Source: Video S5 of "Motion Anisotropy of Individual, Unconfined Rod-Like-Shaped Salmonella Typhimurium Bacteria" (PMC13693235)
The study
The authors use wide-field fluorescence microscopy and single-particle tracking to follow rod-shaped Salmonella enterica serovar Typhimurium in bulk liquid, about 30 µm above the dish surface, and relate each cell's displacement to the direction of its long axis.

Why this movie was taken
It appears to belong to the high-speed set, recorded at 250 frames per second (4 ms exposure) to see the motion in more detail than the standard 43 fps recordings. The cells are wild type, taken at mid-exponential growth and, most likely, suspended in PBS at room temperature. They carry a plasmid for constitutive GFP, so the cell bodies appear bright on a dark background; flagella are not labelled. It is a single greyscale panel. The focal plane is fixed, so each image is a two-dimensional projection of three-dimensional motion. Each image seems to be stored twice (526 frames). No clock is printed. Scale bar 2 µm.

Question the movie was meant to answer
How do the position and long-axis orientation of an individual bacterium change over time, and how do they relate to its direction of travel?

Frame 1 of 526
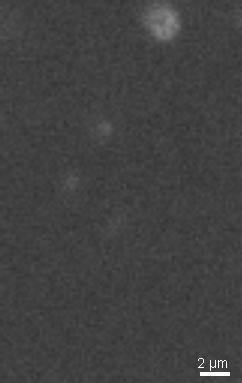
These are single Salmonella cells in open liquid, each a stiff rod filled with constitutively made GFP. Salmonella is known to carry several helical flagella around its body, each turned by a rotary motor that runs on the proton gradient across the inner membrane. When the motors turn counterclockwise, the filaments bundle and push the cell along its long axis while the body counter-rotates; when one or more switch to clockwise, under control of the chemotaxis protein CheY-P, the bundle loosens and the cell reorients. At this size viscosity overwhelms inertia, so the cell moves only while thrust lasts, apart from Brownian jostling. With 4 ms exposures, the experiment asks whether a cell really travels where its long axis points, or wobbles and slips sideways.

At this moment no cell lies cleanly in the focal plane as a rod. The brightest is a mottled disc a little over 2 µm wide, most likely a cell above or below focus, or one seen partly end-on, so its axis cannot be read. Two fainter spots and a barely visible smudge are probably cells farther out of focus. The flagella are unlabelled, and one frame cannot show which cells are swimming.

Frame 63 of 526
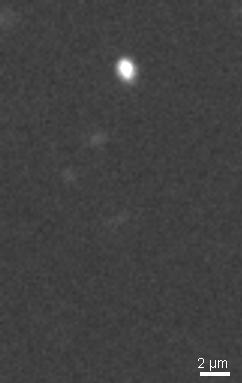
The brightest cell is swimming, and it passes in and out of the focal plane as it goes. It covers about 4.0 µm in projection in roughly 0.25 s (4 ms per frame), near 16 µm/s. Brownian motion would move such a rod only about half a micrometre in that time, so rotating flagella are probably driving it. The faint cells shift less than about 1 µm, in differing directions, which argues against bulk flow carrying everything along.

Its path holds one general course with sideways deviations of up to about half a micrometre, giving no clear sign of a tumble. Its image changes from a mottled disc to a sharp core within the first 50 ms, spreads back to a full disc at about 150 ms, then sharpens again, with brief one-sided haze in between. A body wobbling as it counter-rotates against an off-axis bundle would tip its poles in and out of focus like this, probably on top of bobbing of the whole cell in depth. Now in focus, the short body points about 60° away from its net path. It looks foreshortened, so part of its axis probably lies in depth, and that angle is only a projection.

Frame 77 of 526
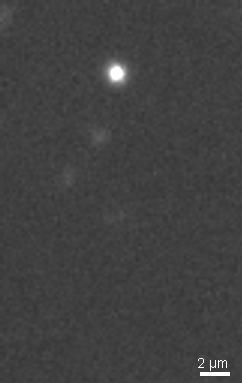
The bright cell keeps swimming while its body swings rapidly out of focus and back, probably wobbling as it counter-rotates against an off-axis flagellar bundle. It advances about 0.7 µm in roughly 56 ms (12–13 µm/s at 4 ms per frame), against about a quarter of a micrometre expected from Brownian motion. Its compact image spreads into a mottled disc within about 20 ms, stays spread for some 15–20 ms, then condenses within another 12 ms or so. One such cycle of about 50 ms suggests roughly 20 Hz, but a single cycle does not establish a rhythm.

The haze first lies on one side of the sharp core and later on the opposite side, as expected if different ends of a tilted rod come into focus. A helical path that bobs the whole cell in depth could contribute. The cell now looks nearly round, so its long axis probably points largely through depth and cannot be compared with its path. The faint cells barely move.

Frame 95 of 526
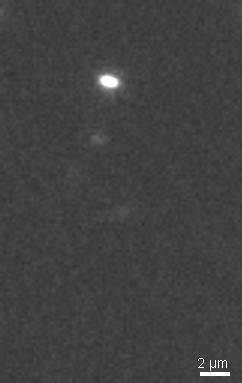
The swimming cell's body is swinging through depth quickly enough for its rod shape to appear and vanish repeatedly, which supports wobble over a simple climb or sink through focus. Within about 72 ms it goes from nearly round to oval, round, oval, round and oval again, and the oval's axis turns from steep to shallow. Brownian rotation should turn such a rod only about 20° in this time, so flagellar torque is probably involved. The oval views come 24 and then about 34 ms apart, perhaps once per half-turn of the body, but three views cannot fix a rate.

The axis now lies roughly 60° from the net path in projection, so the body is not simply pointing where it travels. The cell advances about 0.7 µm overall (10 µm/s), nearly all of it in the first 40 ms. The later slowing could be travel into depth, one part of a helical path, or the bundle briefly loosening; a tumble is not established.

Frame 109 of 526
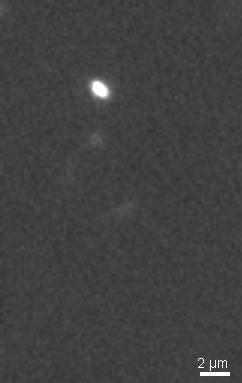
The swimming cell's flagella are probably still driving it: after barely moving for the first 8 ms it picks up again, advancing about 0.8 µm in 56 ms (14 µm/s), so the slowdown lasted only some 40 ms and gives little support to a tumble. It sways sideways by about a quarter of a micrometre as it goes, as an off-axis bundle could make it do.

Its body swings from oval to nearly round and back to oval. While it is round, the haze moves from one side of the core to the opposite side within about 12 ms, as if the tilted rod swept through an end-on view and its other pole came into focus. The two oval views lie about 50 ms apart, longer than the previous spacing, so the swinging keeps no steady rhythm so far.

The projected axis now lies close to perpendicular to the net path. Foreshortening probably exaggerates this, but it shows that the momentary body axis does not predict the course. The nearest faint cell shifts only about 0.2 µm, consistent with Brownian motion.

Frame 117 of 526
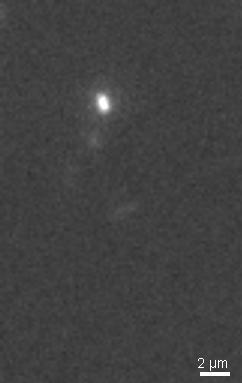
The flagellar bundle probably keeps thrusting while the body swings, and the swimmer's axis now comes into line with its travel. The cell goes from a clear oval to nearly round and back to a narrower oval, as if the rod tipped toward an end-on view and out again. It starts near 15 µm/s and then moves faster, covering about 1 µm in 32 ms (30 µm/s), its quickest net advance since it came into focus. The projected axis ends within about 5° of this path, after lying close to perpendicular to the preceding one. The course has swung by about 65° and the axis by about 30°, as an off-axis body on a helical path would do; a slight reorientation by the motors is also possible, but the cell never stops.

The nearest faint cell barely shifts, so flow is not carrying the swimmer.

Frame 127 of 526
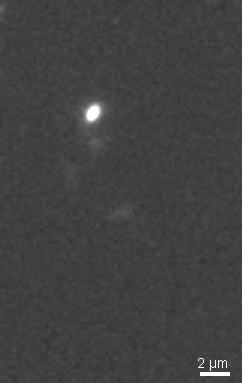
The swimmer's body now swings from side to side about its direction of travel, as expected if an off-axis flagellar bundle pushes a counter-rotating body. Its axis starts roughly 60° to one side of the course it then takes, sweeps through about 75° in 20 ms to pass the path by some 13°, then turns back through alignment and ends about 15° off on the original side over the next 20 ms. The first sweep is much faster than the return. Because the cell stays oval throughout, its axis probably lies closer to the focal plane than before, so less of the swing is foreshortening.

The cell advances about 0.95 µm in 40 ms (24 µm/s) with a slight sideways sway and never clearly stops, while the faint cells shift far less. A brief motor reversal could have caused the large first sweep, but nothing else marks a tumble.

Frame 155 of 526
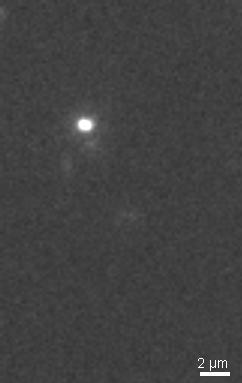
The swimmer probably loses forward thrust while its body turns, the best candidate so far for a tumble or motor-driven pause. It first advances about 0.9 µm in roughly 64 ms (14 µm/s) with a sideways sway, then makes almost no progress over the last 40–50 ms, with shifts that Brownian motion alone could produce.

The axis begins almost in line with the net path and leans about 30° to one side. It then turns fairly steadily the other way by about 85° in some 56 ms, passing through alignment to lie 55° off on the opposite side, so the side-to-side wobble gives way to one sustained turn. That is more than Brownian rotation usually gives in this time, so flagellar torque is likely, perhaps because some motors switched to clockwise and loosened the bundle. The body then becomes compact, bright and nearly round, probably because the rod tips through depth.

Swimming into depth could also hide progress, though the cell stays compact and bright. The nearest faint cell lies about 1.3 µm away in projection but out of focus, so contact is unlikely. A new course would support a tumble.

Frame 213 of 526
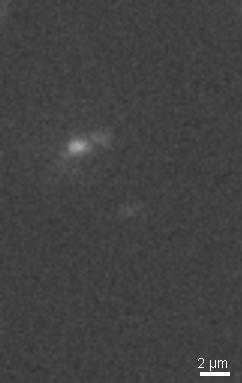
The swimmer first stalls and then probably swims largely into depth. For about 110 ms it edges forward, swerves and doubles back, ending about 0.4 µm from where it began, which Brownian motion alone could produce. Its sharp oval body lies well off the path at first, then shrinks to a compact round view and stays round for about 120 ms before blur sets in. Earlier round views lasted some 10–30 ms, so the rod has probably turned to point through depth rather than merely wobbling past an end-on view.

Over the next 120 ms the cell advances about 1.6 µm (13 µm/s, reaching about 20 in the last 40 ms). Meanwhile its core softens, spreads into a dim mottled disc and then partly sharpens. A body pointing into depth, then leaving focus as progress resumes, fits a bundle that thrusts again along a new axis. This makes a motor-driven reorientation around the stall more likely, although the flagella are unlabelled and a wide helical loop could do something similar.

At the end the axis lies roughly 30° from the latest course. Faint neighbours overlap or flank the cell just before this, so its late position and speed are less certain.

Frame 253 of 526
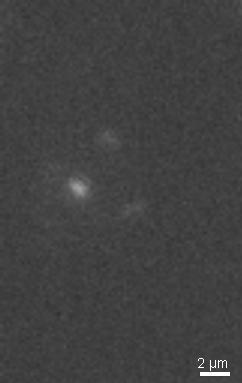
The swimmer is now in a sustained run, so its flagellar bundle is probably delivering steady thrust again. It covers about 2.8 µm on a nearly straight net course, with only slight sideways sway. At 4 ms per frame that is about 17 µm/s, starting near 13 and ending faster; Brownian motion would move it only about half a micrometre in this time.

The course runs roughly perpendicular to the body axis at the start, and about 45° away from the preceding steps. This strengthens the case for a reorientation during the slow phase, but travel in depth and the uncertain position before this run leave a tumble unproven.

The body still wobbles, though it stays dim and somewhat out of focus. Its axis swings within about 30 ms from nearly perpendicular to 10–30° off the path, leans to about 45° on that side, and passes through a dim, rounded view lasting some 50 ms. It reappears 50–70° to the other side, while the cell keeps advancing. Travel therefore follows the net thrust better than the momentary axis. The faint neighbour stays behind, so their overlap was probably projection, not attachment.

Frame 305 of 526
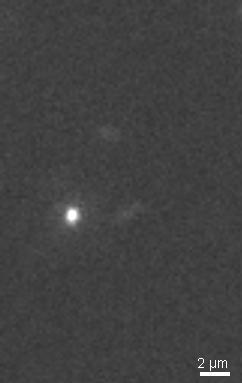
The swimmer first continues its run, then nearly stalls, probably because its flagella stop giving sustained forward thrust. At 4 ms per frame it slows from about 23 to 10–12 µm/s over the first 110 ms. In the remaining 100 ms or so it slips back by about 0.4 µm and then recovers, for a net gain of only 0.1–0.2 µm, within reach of Brownian motion.

While it advances, its projected axis swings from about 60° to one side of the course, through alignment, to 20–40° on the other side, then to nearly perpendicular, supporting wobble about the travel direction. The body keeps swinging during the stall: it shows a shallow, dimmer oval lying across the path, a compact round view for about 20 ms, a steep oval close to the path, and nearly round again. The cell dims only for about 30 ms as the first oval appears and then turns sharp and bright, whereas swimming steadily into depth at the earlier speed should have blurred it. A motor-driven pause or tumble is therefore more plausible than simple travel in depth, though a tight helical turn remains possible. The faint neighbours shift little, so flow does not explain the stall.

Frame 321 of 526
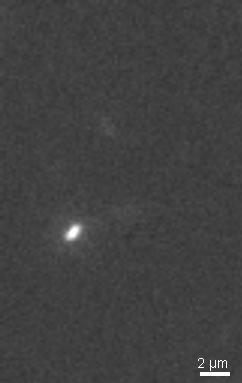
The swimmer is under way again, so its flagellar bundle has probably regained forward thrust after a stall of roughly 100 ms. It advances about 1.1 µm in 64 ms (roughly 18 µm/s at 4 ms per frame), while Brownian motion would move it only about 0.3 µm. The faint neighbours scarcely shift, so flow is not carrying the swimmer. Its course is within about 15° of the one it held before the stall. A brief motor-driven pause fits this stop and restart better than a tumble onto a new heading, but does not exclude a helical turn.

The body wobbles about a nearly straight net course. Its axis goes from near alignment to about 30° on one side, back to near alignment, then to about 45° on the original side, with no clear lean the other way. The two large leans come about 40 ms apart, suggesting roughly 25 Hz if they mark one body turn, though one pair cannot establish it. The cell stays compact, so it is probably running near the focal plane.

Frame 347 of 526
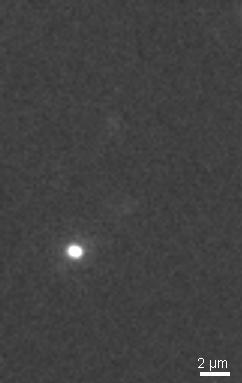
The flagella are probably still pushing the swimmer, but its course sways and its projected progress is less even. The cell advances about 1.3 µm in roughly 104 ms (about 12 µm/s at 4 ms per frame), some three times what Brownian motion would give. It gains only about 0.25 µm in the first 40 ms, lurches forward by nearly 0.3 µm in 8 ms, then runs at about 10–16 µm/s. Meanwhile it drifts about a third of a micrometre to one side and back across its net path, as a helical track would in projection; the slow spell is short and the course continues, so it is weak evidence for a tumble. The faint neighbours shift less.

The body stays compact and bright while its axis goes from about 60° off the net path to 20–30°, looks round as if tipped end-on, returns to about 80°, turns round again, then leans about 70° from the other side. These late oval views come about 32 ms apart with a round view between them, as a swinging rod would give. The cell ends lying nearly across its path while still advancing, so the momentary projected axis remains a poor guide to travel.

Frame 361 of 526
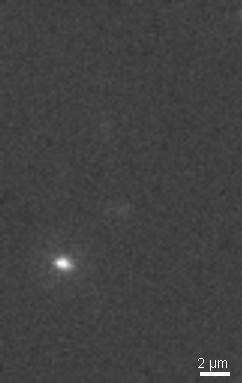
The swimmer's flagella are probably thrusting more steadily again, driving it along a curving path that looks like a helix in projection. The cell covers about 1.1 µm net in 56 ms (about 20 µm/s at 4 ms per frame), against roughly 0.3 µm expected from Brownian motion. Its course swings by more than 60° and then back near its first direction, with no stop. A tumble would be more likely to leave it on a new heading, so an off-axis bundle pushing a counter-rotating body fits better.

The body wobbles through depth as it goes: nearly round at first, it becomes a clear oval 30–35° off the net path, turns round, reappears as a narrow rod nearly across that path, turns round again, and ends about 60° off. The three round views come 20–24 ms apart, which would fit roughly 20–25 Hz if each body turn gives two. At the end the cell dims and one side blurs, suggesting that one pole, or the whole cell, is leaving focus.

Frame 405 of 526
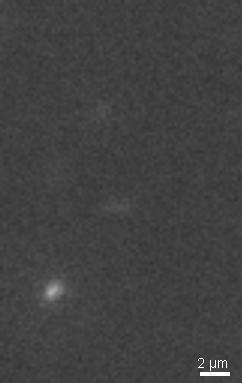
The swimmer keeps going, but with uneven progress and a winding course, probably because an off-axis flagellar bundle sends it round a helix that now also leads out of the focal plane. It advances about 1.9 µm net in roughly 176 ms (11 µm/s at 4 ms per frame), against about half a micrometre expected from Brownian motion. It starts near 19 µm/s, later slows to about 7 for some 50 ms, then leaves at about 20 on a course tilted the other way. The nearest faint cell moves only about 0.3 µm.

For the first 120 ms or so the body alternates between oval and round with unusual regularity, the ovals returning every 20–28 ms. If each body turn gives two oval views, the body turns at about 20 Hz, the firmest wobble rate yet. It continues into the slow phase, so the motors are probably still turning there. Around then the axis swings by about 100° within 24 ms, through a round view, and the cell later dims and spreads. A brief tumble could do this, but so could wobble combined with travel in depth. The cell stayed mostly compact until the slow phase, so the earlier one-sided blur was more likely a tilted pole than the whole cell leaving focus. The axis ends about 25° from the net path but roughly 75° from the latest step.

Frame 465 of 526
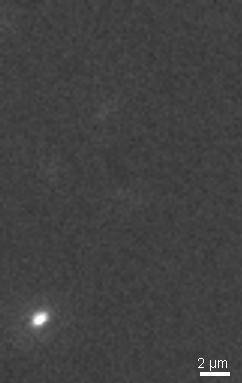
The swimmer is probably still driven by its flagella, but for a time it carries part of its motion into depth, then comes back to the focal plane. During the first 160 ms or so (4 ms per frame) it gains only about 0.9 µm on a zigzag course, near 6 µm/s, and its body dims into a mottled disc, sharpens slightly, and blurs again. It then covers about 1.1 µm in 80 ms (roughly 14 µm/s) and ends compact and very bright, so the dimming was defocus rather than loss of GFP. Leaving and re-entering focus needs a turn in depth, as a wide helical loop or a weak reorientation by the motors would give. A partial loss of thrust is also possible, since Brownian motion alone could account for about half of the early gain.

The net course stays broadly similar, which gives little support to a tumble. The final axis lies roughly 30° from the path. While the cell is out of focus its axis is too blurred to follow the wobble.

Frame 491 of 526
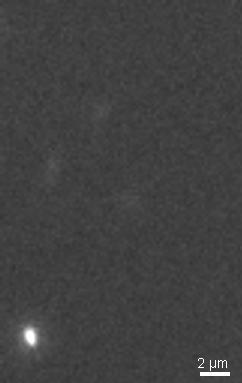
The swimmer may reorient here: its thrust briefly weakens or changes direction, the body turns, and it swims off on a steeper course. At 4 ms per frame it first swerves sideways for about 30 ms at roughly 20 µm/s, peaking near 30, hardly moves for about 16 ms, then leaves at about 25. The course after the pause is roughly 90° from the swerve before it.

Over about 56 ms around this pause the body axis turns by about 110° in one direction, too far for Brownian rotation alone. The course follows the turn late: the cell is still moving sideways while the axis is already swinging across. The axis then drifts back by less than 20° over some 32 ms, unlike the faster earlier wobble, and ends about 10° from the latest steps. Body and course realigning together fits a brief motor switch and bundle re-forming better than most earlier slow phases. Still, a helical sway remains possible, and so short a stall could be travel in depth. The faint cells scarcely shift.

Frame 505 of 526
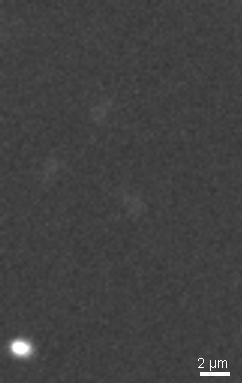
The swimmer's flagella are probably still thrusting, and its body now swings back through most of the turn it has just made. The cell advances about 1.0 µm net in 56 ms (roughly 18 µm/s at 4 ms per frame), mostly at 20–25 µm/s. It scarcely moves for about 8 ms midway, too briefly to call a pause.

The projected axis turns nearly 120°, too far for Brownian rotation alone, and in the opposite sense to the preceding turn. Until the last 8 ms or so the course bends the same way, and for most steps it lies within roughly 20° of the axis, so here the body does broadly point where it travels. They part for one step midway and again on the last short step, leaving the axis about 60° off. Midway the cell looks rounder with haze on one side, so one pole is probably tipped out of focus.

A turn that reverses within about 100 ms looks more like a wide swing of a body on a helical path than a lasting change of heading. This weakens the earlier reading as a reorientation, though continuing switching by the motors is possible.

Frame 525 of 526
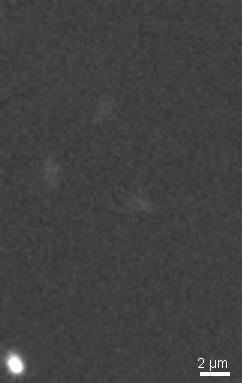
The flagella probably keep thrusting as the swimmer leaves its tight curve and continues on a swaying course. It gains about 1.1 µm net in 80 ms (14 µm/s at 4 ms per frame), against roughly 0.3–0.4 µm expected from Brownian motion. It starts near 10 µm/s, sways one way at about 25, then back across.

The axis begins nearly perpendicular to the net path and roughly matches the faster early step. The body then tips through depth: over about 16 ms, haze switches from one side of the sharp core to the other, as if opposite poles entered focus in turn. The core's sideways jump there therefore overstates how far the whole cell moved. The rod reappears about 45° off the net path, so axis and course have separated again.

This favours wobble on a helical path over a lasting reorientation by the motors, though a brief motor switch remains possible. The faint cells drift only about 0.2–0.4 µm in differing directions, as Brownian motion would give.

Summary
Salmonella swims by turning helical flagella with proton-driven motors; at this scale it stops almost at once when thrust stops. The flagella here are unlabelled, so their action is inferred. Successive images all differ, so times use 4 ms per frame (about 2.1 s in all). One GFP-filled cell travels about 25 µm net in projection, roughly 12 µm/s, while its neighbours wander by amounts Brownian motion can explain.

The swimmer passes in and out of focus until about 0.3 s, then advances with a swinging, often foreshortened body. Near 0.6–0.7 s it stalls while its body turns and tips to point through depth; it then fades out of focus by about 0.8 s and is running steadily by 0.9–1.0 s. It nearly stalls for about 0.1 s around 1.15 s, slipping back slightly, then restarts on almost the same course. Between about 1.35 and 1.57 s its body wobbles most regularly. It leaves and re-enters focus between about 1.6 and 1.85 s, then its axis swings widely one way and back near 1.9–2.0 s. Wobble driven by an off-axis bundle on a roughly helical path explains most of this; brief motor switches remain possible, most of all at the 0.6–0.7 s stall, but no tumble is proven.

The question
The movie answers this partly, for one cell. Position advances fairly persistently: between frames 1, 117, 253, 405 and 525 the net heading varies by only about 25°. The projected axis varies far more, within tens of milliseconds. It is close to perpendicular to the path near frame 109, aligned at 117, swings to both sides by 127 and 253, and is well off the path at 525. During frames 485–505 axis and course mostly turn together. When the body looks clearly oval, its axis lies on average about 33° from the course over the surrounding 16–32 ms, closer than the 43–45° expected if the two were unrelated. So the axis follows the momentary, swaying course loosely, but is a poor guide to the long-term heading. Foreshortening hides the three-dimensional angle, a tilted pole coming into focus can shift the apparent position along the axis, and a single swimmer cannot give a general rule.

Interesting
First, the swimmer keeps a similar heading after its slow phases. The motors may pause or loosen the bundle without a full tumble, or travel into depth may mimic pauses. Tumbles in this species can also turn the cell by small angles, especially when it swims up an attractant gradient [PMC8390861], so a modest turn does not rule one out. I am moderately sure of the heading, not the cause. Three-dimensional tracking of labelled flagella, with a smooth-swimming *cheY* mutant, would separate these.

Second, the body swings widely and usually looks like a short oval. A short cell or a strongly off-axis bundle could increase wobble; tilt could also shorten the image. Work on hook-length mutants of Salmonella proposes that wobble is smallest near the normal hook length, where the bundle is most stable [PMC6126814], so bundle geometry is a plausible source. In the most regular stretch oval views return every 24 ms or so, about 20 Hz if each body turn gives two; elsewhere the rhythm is irregular, so the rate is tentative. Testing would need cells of known length with labelled filaments.

Third, the faint neighbours barely progress beside an active swimmer. They could lack flagella, as Salmonella cultures can hold motile and nonmotile cells together [PMC4173784], or have sheared filaments or low proton motive force. Defocus and short observation make this tentative. A flagellin reporter, filament stain and membrane-potential dye could distinguish these.

